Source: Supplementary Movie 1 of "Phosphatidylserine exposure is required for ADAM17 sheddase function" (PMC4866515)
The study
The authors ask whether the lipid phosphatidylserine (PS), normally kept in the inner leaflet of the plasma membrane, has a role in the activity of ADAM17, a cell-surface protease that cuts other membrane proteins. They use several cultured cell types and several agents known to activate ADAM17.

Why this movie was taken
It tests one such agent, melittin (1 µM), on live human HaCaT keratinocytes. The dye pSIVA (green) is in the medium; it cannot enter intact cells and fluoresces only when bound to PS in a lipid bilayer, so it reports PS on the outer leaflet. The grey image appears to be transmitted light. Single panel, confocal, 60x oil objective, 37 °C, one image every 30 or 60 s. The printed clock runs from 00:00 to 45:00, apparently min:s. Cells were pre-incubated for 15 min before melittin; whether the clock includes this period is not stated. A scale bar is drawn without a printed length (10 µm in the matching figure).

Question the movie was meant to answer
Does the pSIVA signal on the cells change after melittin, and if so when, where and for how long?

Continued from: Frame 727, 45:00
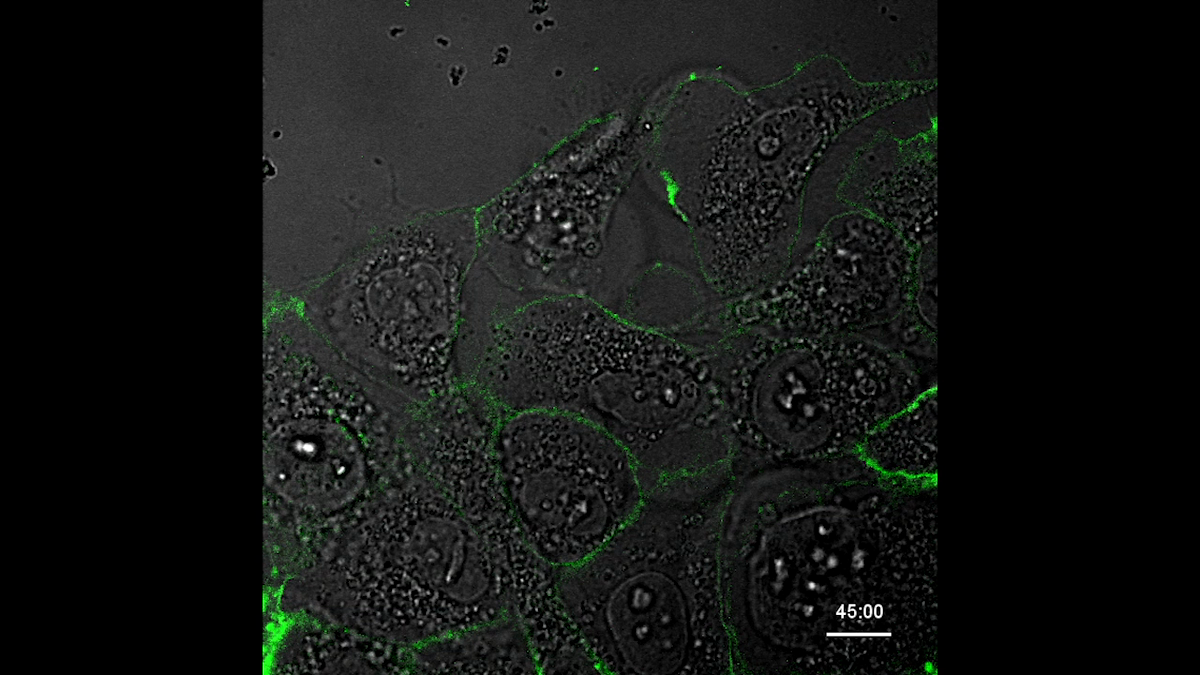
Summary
Keratinocytes normally keep PS on the inner leaflet through flippase activity, while scramblases stay mostly quiet. From 00:00 to 16:00, these HaCaT cells show only isolated pSIVA specks, brisk granule movement and slow remodelling, including a widening gap between cells; most of this is probably the pre-incubation. Between 16:00 and 16:30 PS exposure begins abruptly. By 17:30 it follows many cell borders in beaded lines, and by 19:00–20:00 most of the visible free edge, so contact with a neighbour is not required. Melittin could disturb the bilayer directly, admit calcium, or act through P2 receptors that can drive ANO6 scrambling (PMC6927242); the movie cannot separate these.

The cell interior changes at the same time. From 17:00 to 18:30 nuclei and nucleoli stand out and granular cytoplasm gathers into rounded bodies about 8 µm across, although particles outside the sheet show no focus shift. Granules then stop moving: their pattern, largely replaced within 30 s to 2 min at baseline, is nearly fixed by about 22:00 and stays so. Surface bulges appear from about 18:00, some growing and others flattening or disappearing by 31:30, while marked edges become smoother; swelling or pressure on a weakened cortex would fit. A wedge-shaped cell tip advances between neighbours from 34:30 to about 40:30. Most nuclei and internal membranes never bind pSIVA, but from about 32:30 one cell gains puncta around its nucleus, perhaps dye reaching internal membrane. Since unbound pSIVA is dark, the movie cannot show that the cells are intact. In other cell types 1 µM melittin kills over hours, with ANO6 contributing (PMC6562394).

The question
Yes: PS exposure rises strongly, with onset between 16:00 and 16:30. That is about 1–1.5 min after melittin if the clock includes pre-incubation, which the similar onset in the companion ionomycin recording supports. The 00:00 frame shows the low baseline, 17:30 the border signal, 19:00 the free-edge signal, and 29:30 and 45:00 its persistence. Exposure lasts at least 28.5 min, to the end of recording. Summed signal peaks near 20:30, falls by about 30% to 30:00, partly recovers by 34:00–39:00 as other outlines strengthen, then drops by roughly 40–50%.

The movie answers clearly that the signal changes, but only partly where, how long and why. A confocal section favours steep edges and folds over flat surfaces, changing cell height moves membrane through it, and focus drifts after about 36:00, most strongly after 39:00, just when the late decline occurs. Bleaching could also mimic PS retrieval, although the ionomycin recording does not fade. The addition time is inferred, no untreated control is shown, and ADAM17 activity is not measured.

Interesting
1. Granules stop moving within about 6 min of the first PS exposure and remain still, in the melittin cells and in the ionomycin cells alike. Calcium overload, ATP loss, cytoplasmic gelling or death could do this. Confidence in the arrest is high, in its cause low. Calcium and ATP reporters, a membrane-impermeant DNA dye and melittin washout would test cause and reversibility.

2. PS-marked blebs enlarge and sometimes disappear (tip sphere, 23:30–31:30), and beaded signal becomes smooth contours between 17:30 and 29:30, perhaps as swelling unfolds microvilli. I am fairly confident of the bulging and smoothing, less so of active retraction, because internal movement has largely stopped. An actin reporter and a uniform membrane dye in z-stacks, with and without external calcium or osmotic support, would help.

3. Nuclear outlines and nucleoli gain contrast within 2 min of the first PS exposure, while out-of-sheet particles keep their appearance, and the ionomycin cells do the same. Cell thickening, displaced cytoplasm or ion imbalance altering chromatin and nucleolar packing could explain it. Confidence is moderate that this is cellular and low for the mechanism. DNA and nucleolar markers with potassium or calcium imaging would separate these, and would also show whether the late perinuclear pSIVA puncta mark a leaking cell.

